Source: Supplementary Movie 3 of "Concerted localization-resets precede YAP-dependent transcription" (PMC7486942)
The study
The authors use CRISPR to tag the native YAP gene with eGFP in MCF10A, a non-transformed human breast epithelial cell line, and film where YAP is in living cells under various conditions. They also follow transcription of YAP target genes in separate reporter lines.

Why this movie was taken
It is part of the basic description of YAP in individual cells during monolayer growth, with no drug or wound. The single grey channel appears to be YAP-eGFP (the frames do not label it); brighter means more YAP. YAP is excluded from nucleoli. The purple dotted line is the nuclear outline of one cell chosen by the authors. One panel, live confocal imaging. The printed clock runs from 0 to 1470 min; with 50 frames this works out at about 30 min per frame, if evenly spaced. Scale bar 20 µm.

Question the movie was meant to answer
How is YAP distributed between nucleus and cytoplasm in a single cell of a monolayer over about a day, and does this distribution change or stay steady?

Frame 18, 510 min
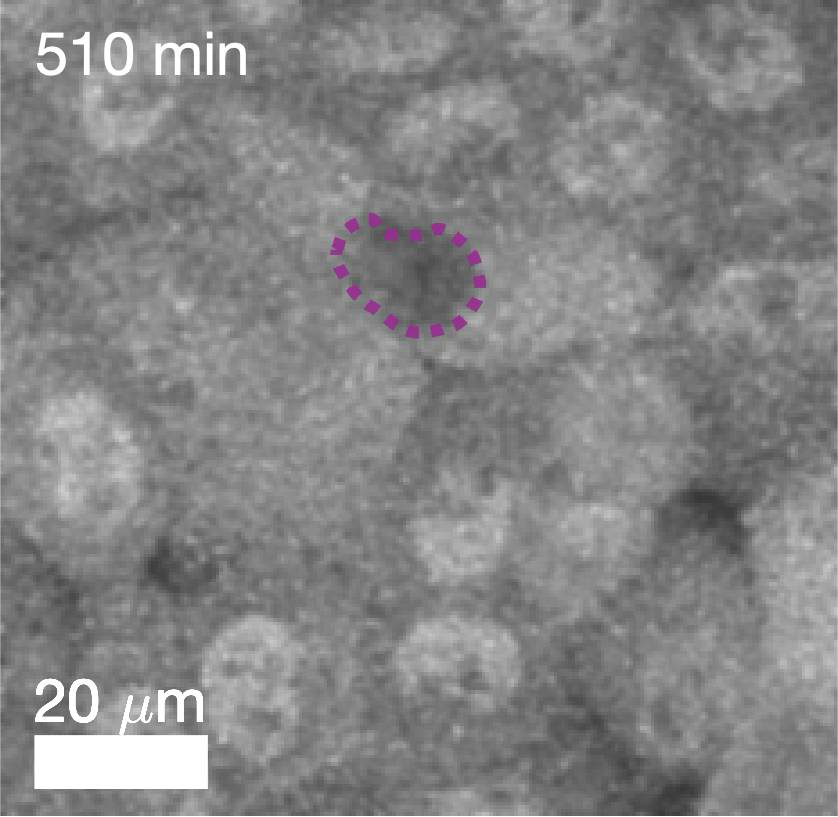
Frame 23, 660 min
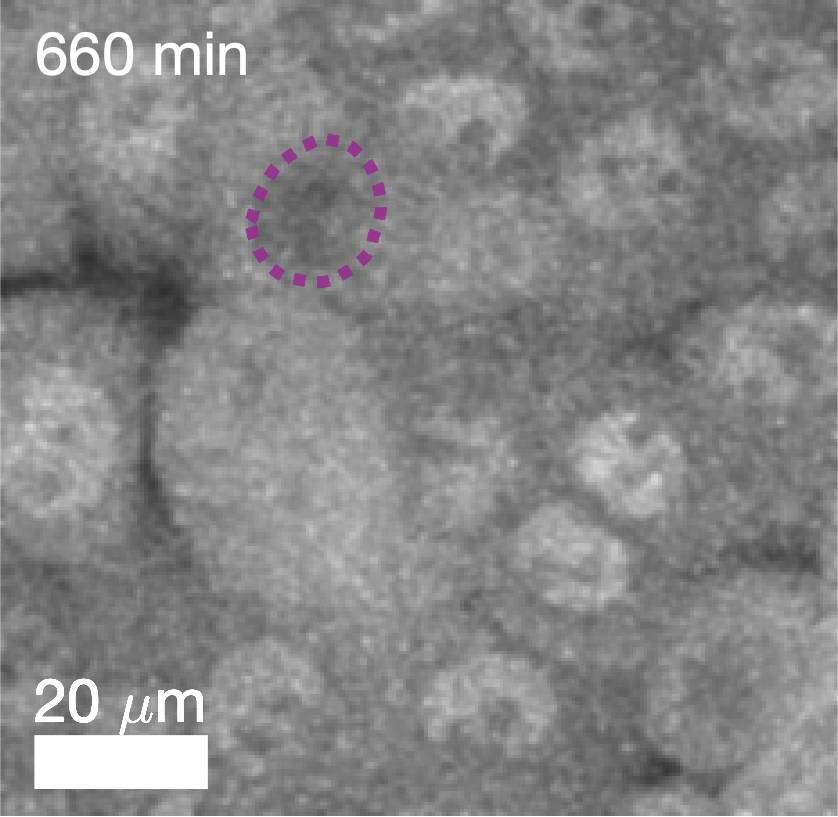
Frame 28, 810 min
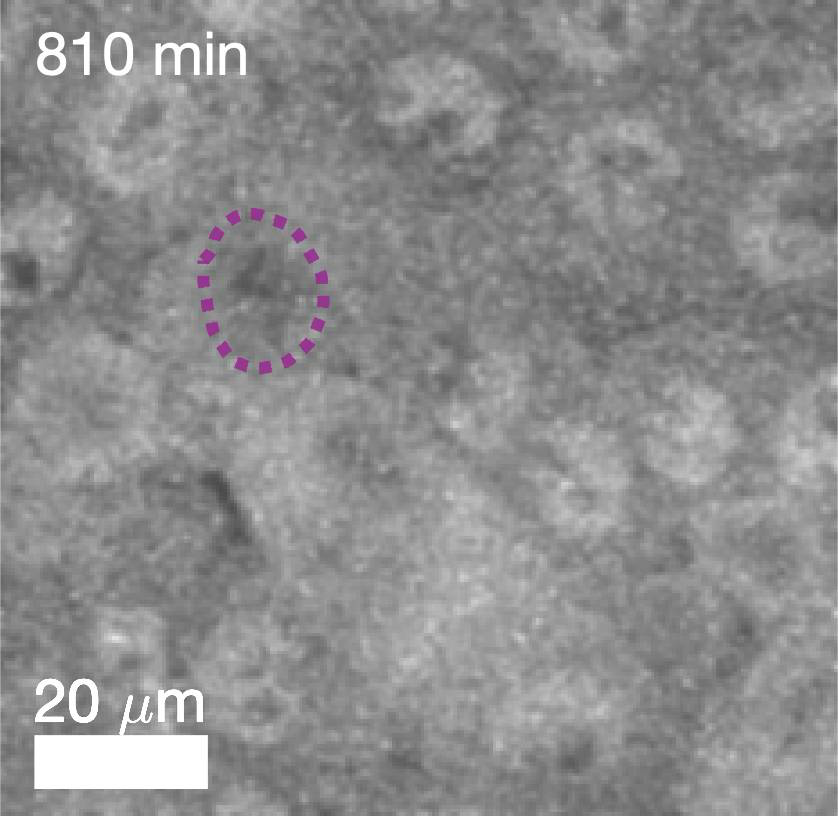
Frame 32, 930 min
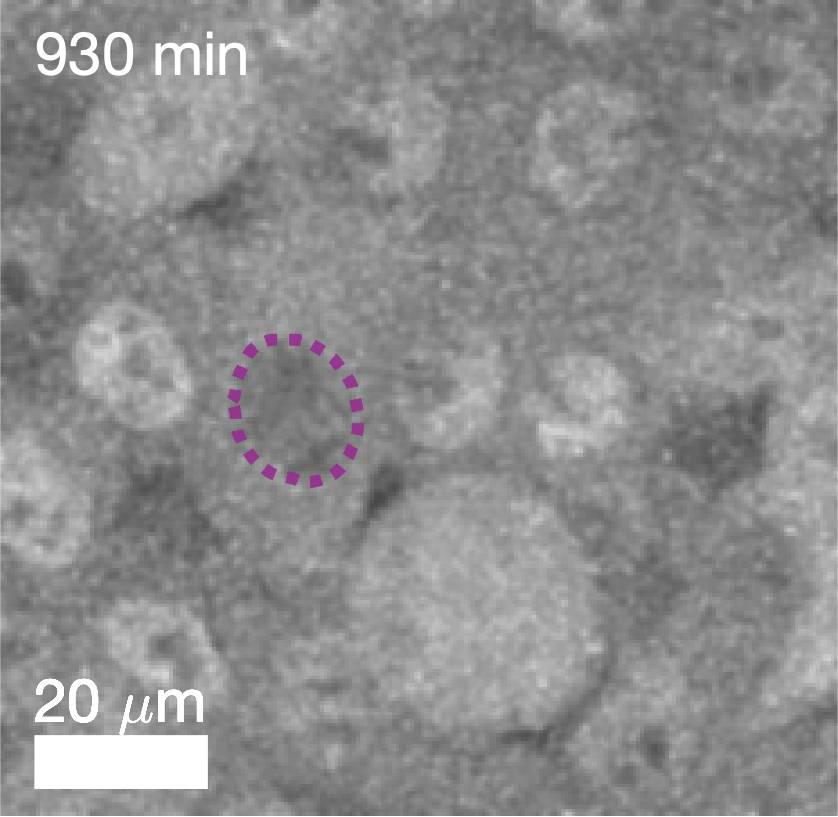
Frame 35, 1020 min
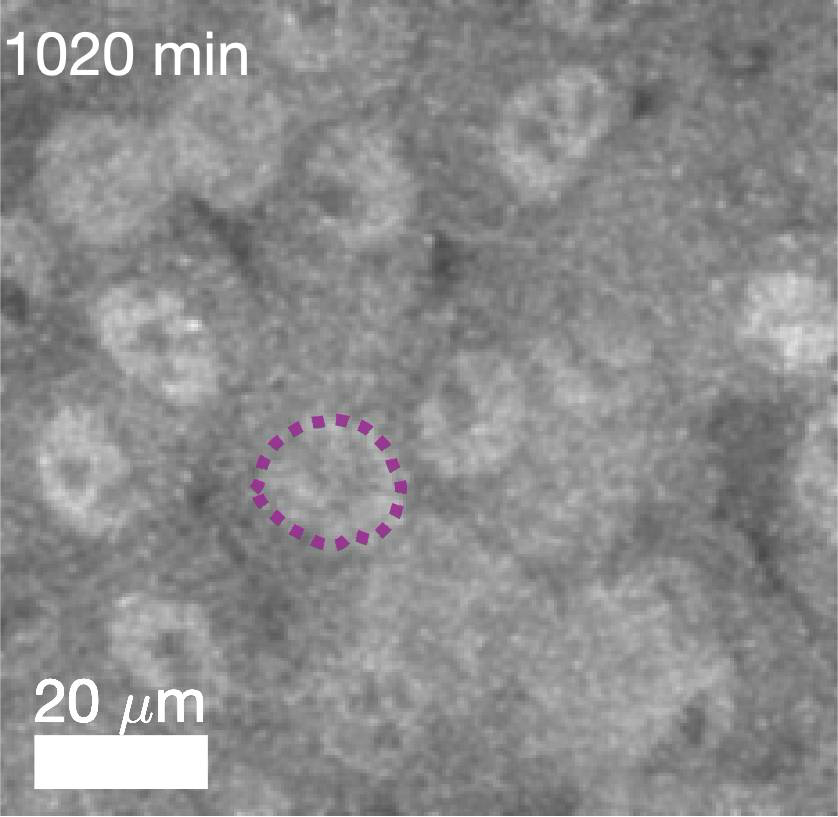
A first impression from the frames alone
The chosen nucleus moves fastest through the sheet during its two deep YAP-depleted phases. Seen: from outline centres read by eye against the 20 µm bar, the nucleus moves about 3-4 µm/h while enriched (60-330 min). It moves about 7-8 µm/h at 420-570 min, when YAP is most depleted, and about 7 µm/h at 810-930 min, the second depletion. It slows to about 3 µm/h at 570-660 min as depletion relaxes, and again at 1020-1110 min once YAP is enriched. The match is imperfect: it is still about 6 µm/h at 930-1020 min while YAP refills. This is not sheet drift. At 420-570 min an upper-right neighbour nucleus hardly moves, and at 810-930 min the right-hand neighbour moves the opposite way. Earlier notes compared YAP with nuclear shape but not with motility. Inference: the cell may alternate between an anchored, YAP-nuclear state and a sliding, YAP-cytoplasmic state, through changed adhesion, traction or confinement. Alternatively, YAP loss and nuclear translocation may both follow a neighbour rearrangement.

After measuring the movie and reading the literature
One cell slides faster while YAP leaves nucleus
One filmed breast cell moved about twice as fast during much of the two periods when the growth regulator YAP was out of its nucleus, but other cells in two movies showed no consistent link, so this is probably one cell's local history rather than a rule.

The tests this claim most needs are many fluctuating cells with speed measured against immediate neighbours, and a membrane or force readout. The second does not exist here. The first I could do only in part, and it gave no consistent support.

The authors outlined one MCF10A cell whose YAP leaves the nucleus and returns more than once in a day. In this one cell, both deep YAP exits (2 of 2) contain a fast run. Speed averages 3.5 µm/h at 60-330 min with YAP nuclear, 7.9 at 420-570 min and 7.3 at 810-930 min. My N/C trace matches the paper's Fig. 3a. Most neighbours were much slower, so this is not sheet drift.

Several measurements speak against a tight link. At 570-660 min YAP is still depleted but the cell is slow. At 750-810 min it is fast with YAP nuclear. The correlation (-0.46 raw, -0.62 after far-field subtraction) has a circular-shift P of 0.02 to 0.10, and little remains after frame 19. A neighbour with mildly low N/C hardly moved, though its match was poor.

Elsewhere the sign varies. The outlined control cell of Movie 4 shows no relation through a full cycle (rho +0.11). Seven other control nuclei there average -0.21 (4 of 7 negative, P=0.30); three are as strong as the main cell, but none is YAP-depleted and several divide. Under PP1 the sign is reversed (7 of 8 positive), with a shared time trend. Eighteen Movie 2 tracks average -0.10 (11 negative, P=0.28), and YAP-poor nuclei are no faster than YAP-rich ones; that sheet is denser.

The likeliest reading is a local rearrangement that moved and squeezed this cell. Fig. 3a shows it thin between a large neighbour and a dividing cluster when YAP is out, broader when YAP is back, and neighbours round up and divide near both episodes. That is by eye and three panels; squeezing and causation are inferred. Plain coincidence is nearly as likely. The anchored-versus-sliding switch is not supported.

The paper plots this cell's YAP (Fig. 3a), density (Fig. 2) and departure statistics (Supplementary Fig. 2) but no speed in what I read. The nearest opened live-imaging paper, PMC8767199, links nuclear YAP with migrating cells, the opposite direction. What is left as new is one cell's timing relation, so I score it low.

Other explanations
(1) Coincidence in a hand-picked cell with two excursions (about 35%). For: circular-shift P 0.02-0.10, little left after frame 19, inconsistent signs elsewhere. Against: 2 of 2 deep depletions contain fast runs and they survive subtraction of surrounding motion. (2) Intrinsic switch between an anchored YAP-nuclear and a sliding YAP-cytoplasmic state (about 8%). For: correlation in this cell; three of seven Movie 4 control tracks at -0.60 or lower. Against: fast while enriched at 750-810 min, slow while depleted at 570-660 min; YAP-poor nuclei not fast in Movie 2; opposite sign under PP1. (3) Fast motion triggers exit, e.g. by nuclear compression or calcium (about 5%). For: the paper ties calcium-driven nuclear compression to resets; in the second cycle speed rises before N/C falls. Against: in the first cycle N/C falls at 330-420 min while speed is 3.5-5.4 µm/h. (4) Drift or outline artefact (about 2%). Against: neighbours, two centroids, printed N/C trace.

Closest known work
PMC7486942 (source, opened): same cell and YAP cycles; no motility analysis. PMC8767199 (opened), nearest live work: nuclear-YAP cells in mouse embryos tracked and migrate persistently; the motile cells are YAP-nuclear, and speed is not compared with N/C within a cell. PMC11112125 (opened): endothelial DLC1 feedback; nuclear YAP highest at the migration front and at low density, very static adhesions hinder migration; fixed-cell YAP. It cites Mason 2019 (PMC6446844, could not be opened; title: YAP and TAZ limit adhesion maturation to enable persistent motility), opposite in direction. PMC10616176 (abstract only): optogenetic YAP timing, no motility in the abstract. Left as new: one cell's timing relation between spontaneous YAP exit and fast displacement.

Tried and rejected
Automatic nucleus detection in Movie 2: many 'bright' hits were cytoplasm between dark nuclei, so discarded for hand-seeded template tracks, some of which still match poorly (lowest 0.13). Dense optical flow is noisy at 30-min steps, so neighbours were tracked singly. Template tracking of the target agreed only broadly and is not independent because the printed outline is in the image. Movie 4 tracks cross mitoses in MCF10A, one N/C value (3.89) is clearly an artefact at a mitosis or edge, and PP1 shares a time trend; they are weak tests. Speed against rate of N/C change: none. The HRas panel, serum and Latrunculin movies were not tested.

